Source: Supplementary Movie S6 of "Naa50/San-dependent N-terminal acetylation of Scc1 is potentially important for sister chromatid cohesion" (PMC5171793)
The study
The authors use genetics, biochemistry and live imaging in Drosophila to ask what Naa50/San, an N-terminal acetyltransferase encoded by the gene separation anxiety (san), does in dividing cells.

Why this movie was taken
It shows a cultured Drosophila S2 cell treated with double-stranded RNA against san for 96 h; Movie S5 is the matching control-RNAi cell. Cells stably express GFP-α-tubulin (microtubules) and mCherry-CID (a kinetochore/centromere marker), and were plated on Concanavalin A. Three panels show the same field: by matching them to the merge, left is GFP-α-tubulin in grey, middle is CID-mCherry in grey, right is the merge (tubulin green, CID red). Frames are maximum projections of 5 z-sections 0.8 µm apart, one every 30 s; the printed clock (h:min:s) runs from 00:00:00 to 02:03:30. No scale bar is visible in the frames seen. The white arrowhead in the middle panel was added by the authors to follow one object over time.

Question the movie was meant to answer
How do the spindle and the CID-marked kinetochores behave over time in a cell depleted of San?

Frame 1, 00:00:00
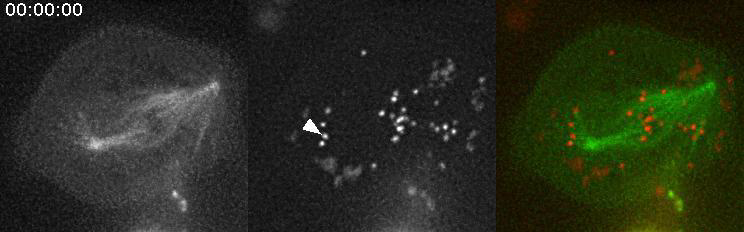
This is a mitotic S2 cell whose spindle has to capture and sort its chromosomes. Each replicated chromosome carries two sister kinetochores, marked here by CID, the fly centromeric histone H3 variant. Normally cohesin holds the sisters together, so when microtubules from opposite poles pull on them the linkage resists, creating tension that stabilises attachment and brings the pairs to the spindle equator. Separase cuts cohesin only once the checkpoint is satisfied. Earlier work in flies and human cells linked San/Naa50 to sister-chromatid cohesion, so depleting it tests whether that linkage survives while the spindle pulls.

The cell has already built a bipolar spindle: tubulin converges on two foci, joined by bent, uneven microtubule bundles. The kinetochores, however, form no metaphase plate. Some cluster mid-spindle, one group lies at or beyond one pole (including the arrowed one), others sit near the opposite pole, and a few lie well off the spindle. Many CID spots look single, without an obvious partner, which would fit sisters already separated, but one projected frame cannot exclude unaligned intact pairs or early congression. Two compact sets of sisters, as in normal anaphase, are not present. The dimmer, diffuse mCherry patches are probably not kinetochores.

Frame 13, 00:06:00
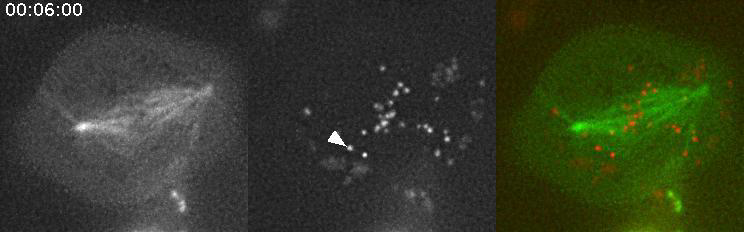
The spindle is still moving chromosomes, but one at a time. The arrowed kinetochore began behind its nearest pole and now lies on the equator side of it. Its two neighbours made the same passage independently: one ran ahead toward the spindle middle, while the other drifted away from the arrowed one. Part of the crossing is the pole itself swinging outward as the spindle straightens, but the kinetochores also advanced through the cell. This looks like congression, probably by capture from the opposite pole, plus-end motors carrying kinetochores along microtubules, or polar ejection of chromosome arms.

Not all chromosomes follow. Another kinetochore stays beyond that pole, and several remain scattered toward the opposite one. The central group holds its place, and some elongated or closely spaced CID signals there could be intact sister pairs. Unpaired sisters remain plausible, but independent movement alone cannot distinguish them from separate chromosomes. No collective poleward anaphase movement has begun.

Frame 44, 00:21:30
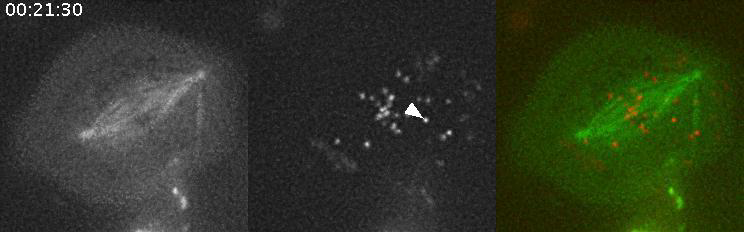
The spindle has handed the arrowed kinetochore from one half to the other, and a close companion was lost on the way. The outer of its two former neighbours, which had drifted off, was back against it by 07:00, while the neighbour that had run ahead stayed by the spindle. The two lie so close that the arrow may pass from one to the other here. They then swung well out to the side of the spindle together, hardly changing their spacing for more than 4 min. Between 11:30 and 12:00 they parted abruptly: the arrowed one was inside the opposite half-spindle by 13:00 and has moved little since, while its companion was left behind. What I called congression was therefore not settling at the equator.

Capture by fibres from the opposite pole probably pulled one away. Returning to each other and then travelling together for minutes makes a chance contact less likely: sisters with a weak residual linkage would behave this way. Two chromosomes carried by the same sparse microtubules remain possible.

Nearby, a splayed microtubule bundle from that pole ends near two other kinetochores, suggesting attachment to one pole only. The spindle remains bipolar and a central cluster persists, with kinetochores still scattered on both sides, so neither a complete metaphase plate nor coordinated anaphase has appeared.

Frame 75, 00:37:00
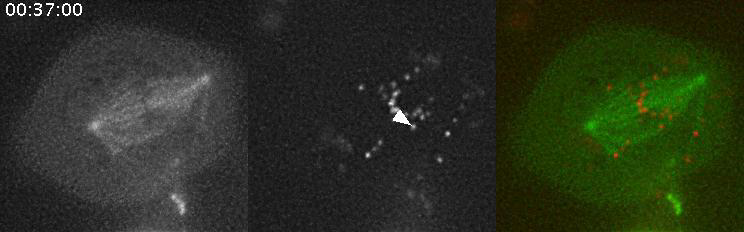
The spindle keeps reshuffling kinetochores without committing to anaphase. The arrowed one drifted slightly further into its new half until about 29:00-30:30, then reversed and moved back toward the equator, fastest after 34:30. Its attachment there was therefore not a one-way pull to the pole.

The two kinetochores by the splayed bundle stayed almost touching until about 36:00, loosened slightly by 36:30 and then sprang apart, the gap more than doubling in the last 30 s. A sister pair losing its residual linkage would look like this, though loosely neighbouring chromosomes remain possible.

The other pole, the arrowed kinetochore's first, has sent out its own side bundle, which ends near a row of three kinetochores, probably attached to that pole alone. In the middle, several kinetochores lined up across the spindle while a smaller group slipped toward the arrowed one's half, so partial alignment coexists with continued scattering. The poles have moved closer by about 8%, whereas anaphase would normally elongate the spindle; this fits a cell still in prometaphase-like arrest, probably with the checkpoint active.

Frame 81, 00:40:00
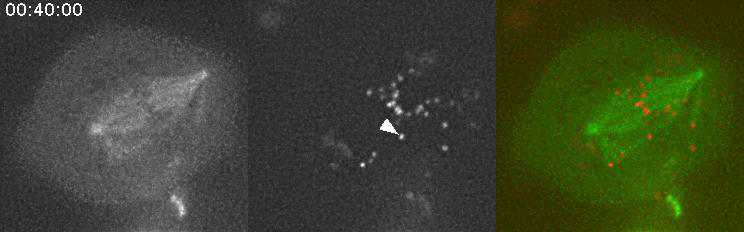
The spindle is still pulling on individual kinetochores and stays in its prometaphase-like state. The arrowed kinetochore finished its return quickly, by about 38:30, then nearly stopped. It is now level with the central cluster but well out on the spindle's flank, with no visible partner, so this is not stable biorientation at a plate. Weak or changing attachments would explain a run followed by a stall.

The two kinetochores by the splayed bundle came back towards each other within about 90 s, were closest near 38:30, then parted again. My earlier reading, a pair losing its residual linkage, now looks too strong: an elastic tether could produce this recoil, but so could separate kinetochores reversing independently on dynamic microtubules.

Several kinetochores of the smaller group strung out toward the pole on that side, while the row of three at the other pole's side bundle moved outward together, still close. The poles did not separate appreciably, and no coordinated anaphase appears.

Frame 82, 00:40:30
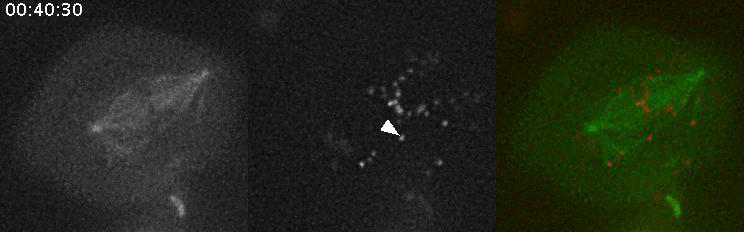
The two kinetochores by the splayed bundle separated abruptly. The outer one jumped away from the spindle, while its neighbour barely moved, so the gap between them grew by roughly two thirds in 30 s. If they are sisters, intact cohesion is not holding them, because a firm link should have dragged the neighbour along or held the outer one back. They could still be unrelated chromosomes that only met in passing.

The jump carried the outer kinetochore away from the pole with the splayed bundle and hardly closer to the other, so it was not a poleward pull. Probably it lost its attachment, was pushed out by growing microtubules, or was caught by sparse microtubules off the spindle.

The arrowed kinetochore, the central cluster and the row of three stayed almost in place, and the poles did not separate, so this was a local event and not anaphase onset. Tubulin and CID dimmed together across the field, which is probably optical and not spindle disassembly.

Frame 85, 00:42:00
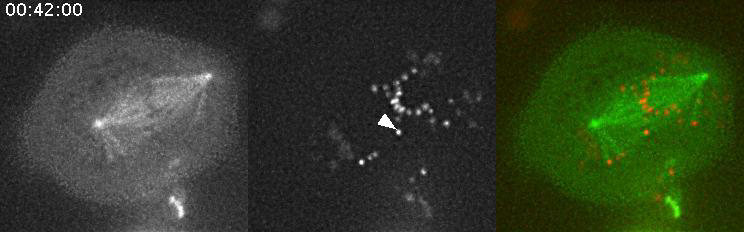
The outer kinetochore keeps travelling after its jump, but it is slowing, from more than half of that pace to about a third of it. It runs almost parallel to the spindle axis, well outside the spindle, and has passed the level of the equator toward the other half. This brings it closer to the pole with the row of three, so that pole may now be pulling on it. However, no bundle visibly links them, and it has come to lie beside a small off-spindle tubulin patch, so sparse cytoplasmic microtubules could be carrying it. Its neighbour stays at the splayed bundle's end, and the gap keeps widening without recoil, which weakens the idea of an elastic tether.

The arrowed kinetochore edges slowly back toward the spindle, still without a partner. The row of three and the central cluster hold position and the poles stay equally far apart, so there is no anaphase. With the brightness recovered, the spindle fibres are intact, confirming that the dimming was not disassembly.

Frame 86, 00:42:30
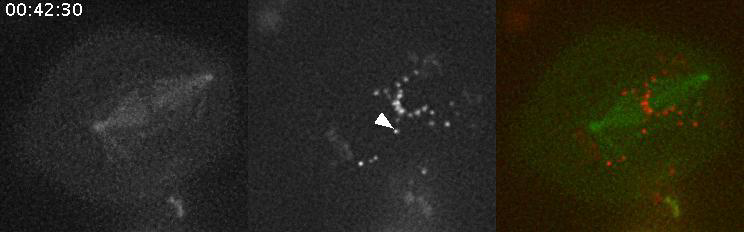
The spindle remains in its prometaphase-like state, and no kinetochores separate collectively in these 30 s. The outer kinetochore has almost stopped after its drift, while its former neighbour also stays put, so the gap between them persists without recoil. My suggestion that the far pole was reeling it in now looks weaker, because a sustained poleward pull should have kept it moving.

That pole shifts a little toward its row of three, and the row moves outward in the same general direction, its inner two members most. This could mean the side bundle couples them to the pole, but the steps are small. The arrowed kinetochore makes only another slight move toward the spindle, still unpartnered.

Tubulin dims in the spindle, the cytoplasm and the bright structure at the cell's edge alike while both poles stay linked, so this is probably optical again and not microtubule loss.

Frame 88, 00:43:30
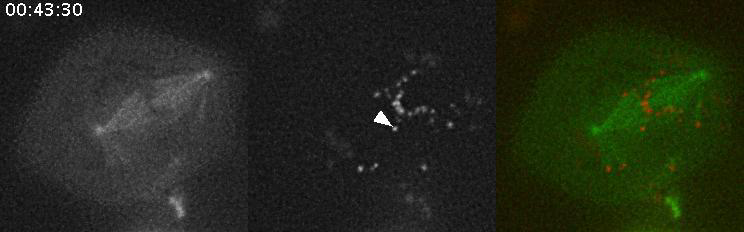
The spindle swivels a little between two poles that stay about equally far apart, and it holds its arrest-like state. The row of three at the side bundle moves away from the spindle, mostly in the last 30 s and further than its pole does, so the swivel explains only part of this. Microtubule growth or weak pole attachment probably accounts for the rest. The outer kinetochore instead edges back toward the spindle and stops beside the sparse off-spindle tubulin, which may be holding it. The gap to its former neighbour narrows by only about 5%, so there is still no spring-like recoil between them.

The opposite pole's splayed bundle now points clearly at that neighbour, supporting attachment there. The neighbour has moved slightly further from the pole, however, so the pole is not reeling it in.

Tubulin brightens in the whole field, again probably optically, revealing fibres on both sides of the central cluster. The arrowed kinetochore barely moves, and anaphase has not begun.

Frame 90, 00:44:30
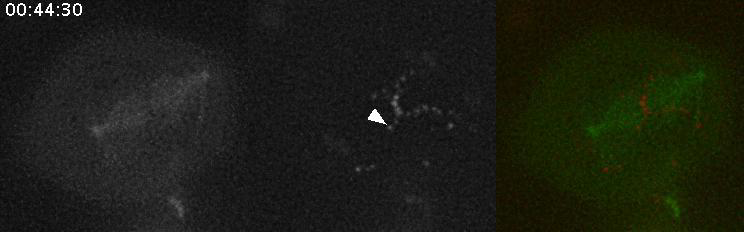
The spindle stays in its arrest-like state. It shifts slightly toward the pole with the side bundle and its row of three, and that pole moves a little more than the rest, so any increase in spindle length is too small to call elongation. The arrowed kinetochore, until now edging back toward the spindle, steps the same way in the last 30 s, about as far as the pole and further than the central cluster. It may be coupled to that pole, but one small step cannot show this.

The outer kinetochore continues slightly back toward the spindle and is not firmly held by the sparse tubulin, as I had suggested. Its former neighbour at the splayed bundle does not follow, again showing no link.

On the splayed bundle's side, the string of kinetochores running from the cluster stretches toward that bundle, probably because its members are pulled individually. Tubulin and CID dim together, so the faded bundles do not indicate disassembly.

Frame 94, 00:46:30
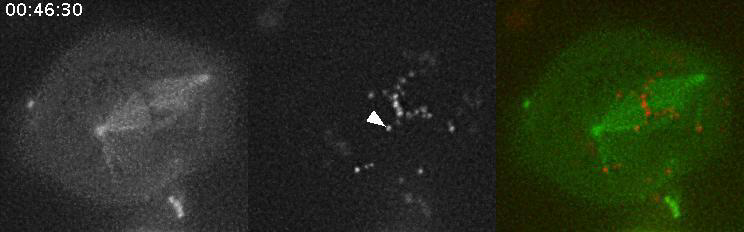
The spindle stays in its arrest-like state while kinetochores keep moving individually. The outer kinetochore held still until 46:00, then took one step mostly parallel to the spindle axis, toward the pole with the side bundle and slightly outward, so its return to the spindle has at least paused. Its former neighbour at the splayed bundle did not follow, again showing no tether.

The string on the splayed bundle's side shortens: the members that had reached toward the bundle retreat toward the central cluster while the kinetochore at the bundle's end stays, fitting independent attachments better than capture as a unit.

The pole with the side bundle moves slightly inward, undoing its earlier shift. The arrowed kinetochore now lies at the tip of a fibre from that pole, which supports attachment there. Yet it barely moves as the pole comes closer, so that fibre has probably shortened, and no partner is evident.

Tubulin and CID brighten together, probably as focus recovers. Dense fibres flank the central cluster, but the poles are not separating and anaphase has not begun.

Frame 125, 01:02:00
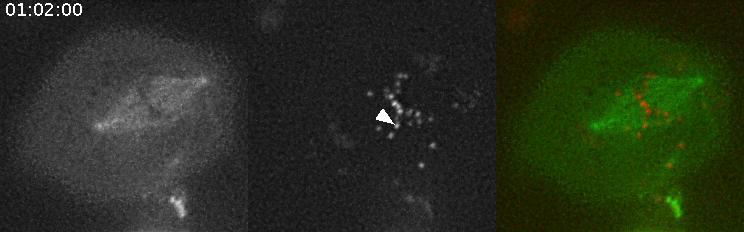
The spindle gathers its scattered kinetochores toward the equator, yet still does not enter anaphase. The row of three at the first pole's side bundle swings in toward the spindle, mostly by 49:30, as the bundle folds in and shortens; its kinetochores then creep equatorward and settle beside the arrowed one. Crosslinking motors probably zipper the stray bundle into the spindle, while microtubule growth and polar ejection forces carry the chromosomes on.

The arrowed kinetochore moves slightly inward and now sits at the edge of the central cluster, still without a clear partner. Being there need not mean biorientation: in other cells, even unpaired chromatids can reach the equator when one kinetochore is held by both poles.

On the other side, the string draws back toward the cluster. The kinetochore at the splayed bundle's end leaves it at about 57:00, and the bundle is now no longer evident, so that attachment was temporary. It wanders out past its former neighbour, which is moving inward; the two come close again at about 01:01:00, then separate, so they still show no lasting link. Both remain off the spindle. With the poles slightly closer together, the prolonged arrest continues.

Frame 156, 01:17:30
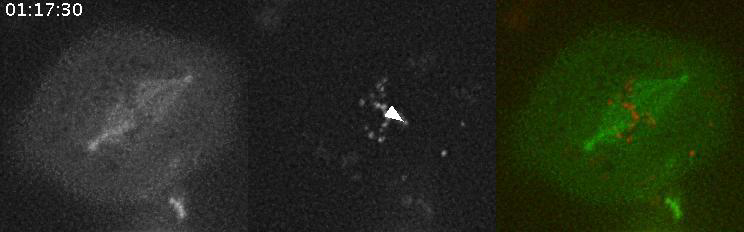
The spindle tilts while staying about the same length, and it still loses one kinetochore from its midzone as it gathers others. The arrowed kinetochore sits nearly still at the edge of the central cluster until about 01:12:30. It then crosses within about 3 min to the equator's other side, toward the pole that earlier had the splayed bundle. The step outpaces the gradual tilt, so a change in attachment probably drove it. My earlier reading that it had settled there was therefore too strong. A CID spot close beside it at 01:15:00 could be a string member met in passing and is no proof of a sister.

One off-spindle kinetochore jumps to the string's tip at about 01:02:30 and is drawn back with it toward the cluster by 01:07:00, so it has probably been captured. The other, brighter one drifts toward the level of the same pole without nearing the spindle. Meanwhile a faint kinetochore that had been at that half-spindle's flank wanders outward after about 01:06:00, so losses still accompany captures. The opposite half-spindle has narrowed, probably by fibre bundling. CID dims overall, probably from bleaching. Without coordinated separation, the arrest-like state persists.

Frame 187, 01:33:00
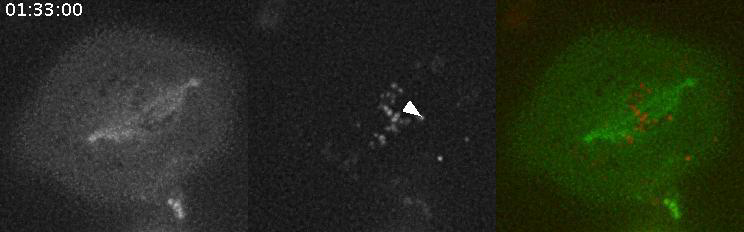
The spindle rocks without lengthening and still holds its kinetochores short of anaphase. Its axis tilts one way until about 01:28:00 and then partly swings back, while the poles stay about equally far apart. Cortical pulling on astral microtubules could do this. The central kinetochores keep their loose band across the equator, and those on its flank rearrange as the spindle turns. One kinetochore on the side of the pole that had the side bundle is no longer separate by 01:28:00, and has probably joined the band.

The arrowed kinetochore does the reverse. It edges away from the band by about 01:23:00, pauses, and draws away further after 01:29:00, closer to the pole it had approached earlier. The band does not follow, so this is probably a pull from that pole on a kinetochore with little or no opposing attachment.

Two CID spots remain off the spindle. The brighter hardly moves, while the faint one, lost earlier from the spindle's flank, drifts back away from the nearer pole's level. Both are probably uncaptured and could be sustaining the checkpoint.

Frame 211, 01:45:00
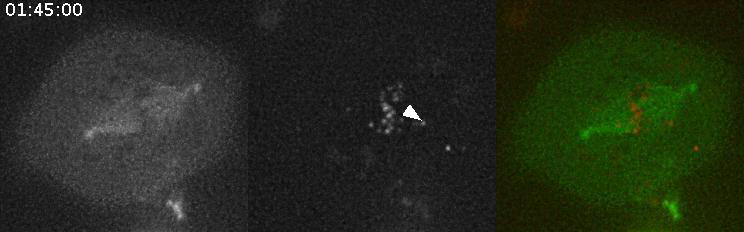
The spindle now moves the arrowed kinetochore back and forth beside a fairly steady central band. It runs outward until about 01:36:30, turns, and is back near its starting distance by 01:41:00, then edges out again. The band does not follow, so the motion is its own. The reversal weakens my reading of a sustained pull with little opposition: alternating microtubule growth and shortening at its attachment, polar ejection forces or weak opposite-pole contact could drive it. Fibres from the nearer pole fan apart by 01:41:00–01:43:00, one passing close to it, which fits attachment there.

The band becomes more compact as kinetochores at its lagging end draw in, while one faint kinetochore lingers on the opposite pole's side. The brighter off-spindle kinetochore drifts slowly toward the nearer pole's level, without visible fibres, so it is no longer motionless but probably still uncaptured. With spindle length unchanged and no coordinated separation, the arrest-like state persists.

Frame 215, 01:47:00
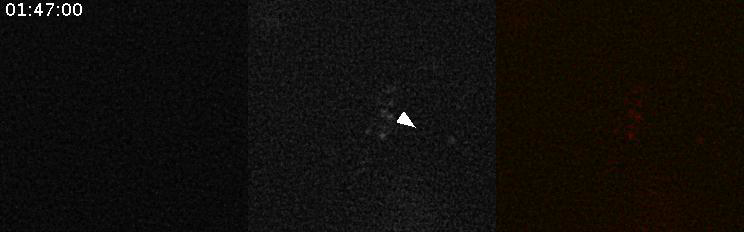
The spindle stays in its arrest-like state through 01:46:30, tilting slightly while its poles remain about equally far apart. By 01:46:00, fibres from the pole nearest the arrowed kinetochore resolve into two main bundles. One runs to the far edge of the central band and the other slants toward the arrowed kinetochore, strengthening the case for its attachment to that pole. Even so, its distance from the band barely changes, so the pull is probably balanced for now by microtubule growth or polar ejection forces. The off-spindle kinetochore only jitters, with a fainter CID spot beside it, and remains probably uncaptured.

At 01:47:00 tubulin vanishes from spindle, cytoplasm and the structure at the cell's edge alike. Depolymerised microtubules would leave fluorescent tubulin in the cytoplasm, so this is an imaging dropout. The dimmed CID band persists in place, with no sign of anaphase, but the arrowed kinetochore cannot be resolved.

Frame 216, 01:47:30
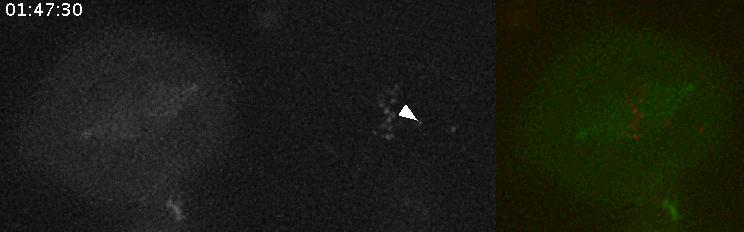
The spindle is still bipolar and short of anaphase. Tubulin reappears within 30 s in both half-spindles, the cytoplasm and the structure at the cell's edge, which confirms that the previous loss was an imaging dropout. The signal is still too weak to trace individual bundles, so this frame cannot test whether the fibre toward the arrowed kinetochore persists.

The central kinetochores still form a band between the two poles, with no sign of two sets moving apart. The arrowed kinetochore is just detectable again, faint and alone on the side of its nearer pole, well clear of the band. It therefore still seems to be held away from the equator, probably by that pole with some opposing force. The off-spindle kinetochore has stepped slightly toward the level of the same pole. This is hardly more than its earlier jitter, and no fibre visibly reaches it, so capture is not shown.

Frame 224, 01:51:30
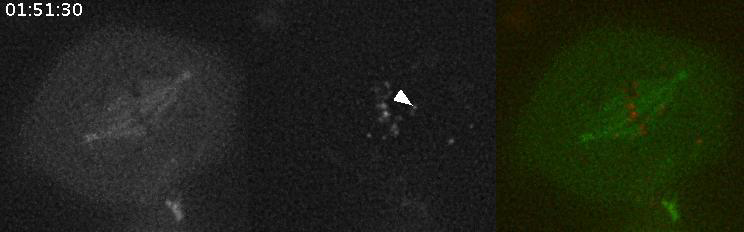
The spindle tilts by roughly ten degrees at almost unchanged length, and its chromosomes mostly turn with it, still short of anaphase. The central band reorients to stay across the spindle, as expected if fibres hold its kinetochores from both sides. With the tubulin signal partly recovered by 01:51:30, bundles flank the band in both half-spindles. One kinetochore stands clearer on the opposite pole's side, too little for coordinated separation.

The arrowed kinetochore gradually follows its nearer pole and draws in toward the spindle axis, yet comes little closer to the equator. This strengthens the case for attachment to that pole.

The off-spindle kinetochore does the opposite: it drifts away from that pole, mostly after 01:50:00, so its earlier small step was not the start of capture. A fainter CID spot, probably its earlier neighbour, moves the other way, and the gap between them widens. Unlinked sisters would do this, but so would unrelated chromosomes. Both are probably still uncaptured and could keep the checkpoint active.

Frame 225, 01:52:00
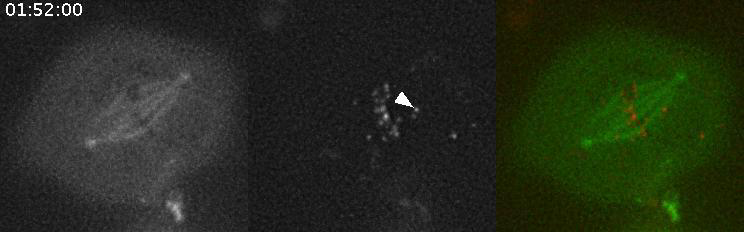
The spindle stays bipolar and arrested, tilting only a few degrees more while the distance between its poles is unchanged. Tubulin brightens in the spindle, the cytoplasm and the structure at the cell's edge together, so this is probably better focus and not new assembly. It reveals continuous-looking bundles bowing from pole to pole around the central band. The arrowed kinetochore lies beside the outer bundle from its nearer pole and stays about as far from that pole, which fits attachment there, although bundle and kinetochore could simply overlap in projection.

The band holds its place without splitting, and the faint kinetochores now visible on the opposite pole's side are probably just better resolved.

The off-spindle kinetochore reverses, stepping back toward the nearer pole's level and slightly closer to its faint companion. With no fibre reaching it, this looks like wandering, so the earlier widening gap says little about whether the two are sisters.

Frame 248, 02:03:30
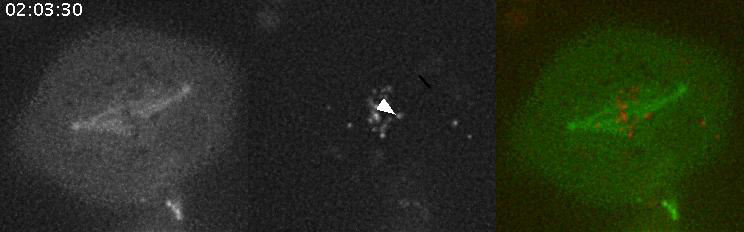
The spindle swivels by nearly 20 degrees at almost constant length, and its central band turns with it, so the band is still probably held by fibres from both sides. The arrowed kinetochore steps outward until about 01:54:00, then reverses and closes on the band, mostly after 01:58:00. Its nearer pole moves little in that phase, so this is its own motion, probably a growing fibre or polar ejection force. It ends just off the band with no evident partner, so its oscillation continues.

On the opposite side, a kinetochore separates further from the band and follows its outward-moving pole, which suggests attachment mainly there. The two off-spindle CID spots come together by 01:56:00, then part again, with no visible fibres, so they still look uncaptured.

After two hours there is no anaphase. Repeated independent movements and scattered single CID spots fit failed sister cohesion with an active checkpoint, but this movie alone shows neither sister identity nor checkpoint activity.

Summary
A mitotic spindle must attach sister kinetochores to opposite poles while cohesin resists the pull, and anaphase normally waits until attachment is complete. This San-depleted cell already has a bipolar spindle at 00:00:00, but its CID-marked kinetochores are scattered around both poles, the midzone and the cytoplasm. The arrowed kinetochore leaves its first pole's vicinity, travels beside a companion from 07:00 to 11:30, parts from it abruptly and is inside the opposite half-spindle by 13:00. It returns to the equatorial level by about 38:30, reaches the edge of the central cluster by 01:02:00, and crosses to the other side between 01:12:30 and 01:15:30. It then swings out until 01:36:30, back by 01:41:00, out again by 01:54:00 and back, ending just off the band. Other kinetochores also move independently, including two that stay almost touching until 36:30, spring apart, meet again and separate at 40:30. Between 46:30 and 01:02:00, stray bundles fold in or disappear and the spindle gathers most kinetochores into a loose equatorial band. The poles draw about 12% closer in the first hour, then keep their distance while the axis tilts. No coordinated anaphase appears by 02:03:30.

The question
Partly answered. The San-depleted spindle stays bipolar for two hours without elongating, while its kinetochores scatter (00:00:00), move individually (06:00–46:30) and later form an incomplete band (01:02:00–02:03:30). The arrowed kinetochore, which the authors' legend calls a single chromatid, repeatedly changes direction without a lasting partner, and others stay off the spindle; this behaviour is clear. The matching control cell behaves differently: from an intact nucleus it builds a plate of two kinetochore rows and separates them at about 30 min. The contrast fits lost sister cohesion and a prolonged prometaphase-like arrest, consistent with earlier work. However, the projections do not identify sisters and nothing reports checkpoint activity. Two close pairs part abruptly (12:00, 37:00), but whether they were sisters is unproven. Most cohesion loss could precede filming, or follow a long arrest, which by itself can scatter chromatids in human cells (PMC3149067). One cell per condition cannot establish the cause.

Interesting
First, the spindle gathers kinetochores into a band that turns with it between 01:47:30 and 02:03:30, although many may lack sisters. Single kinetochores may be held by both poles (merotelic attachment). The gathering is clear; the mechanism is uncertain. Chromosome-specific FISH plus electron tomography of fixed cells would identify sisters and fibres.

Second, the arrowed kinetochore oscillates beside a steady band (01:33:00–02:03:30). In fly embryos, isolated chromatids made by cutting cohesin also move dynamically, through cycles of attachment and detachment driven by error correction (PMC6168270). Polar ejection forces on its arms could instead oppose one pole's pull without a sister. Attachment to the nearer pole is likely but the opposing force is a guess; Aurora B inhibition, chromokinesin depletion or laser-cutting its fibre would separate these.

Third, two CID spots remain off the spindle late in the movie, with no visible fibres. The brighter had probably sat at the splayed bundle until about 57:00 and the fainter at the spindle's flank until about 01:06:00, so both seem to have been lost from the spindle and not merely never found. They could sustain the checkpoint, although sparse microtubules may be undetected and extrachromosomal CID is possible. I am moderately confident they are uncaptured. DNA and Mad2 or BubR1 imaging, plus Mps1 inhibition to see whether the cell exits mitosis, would test this.

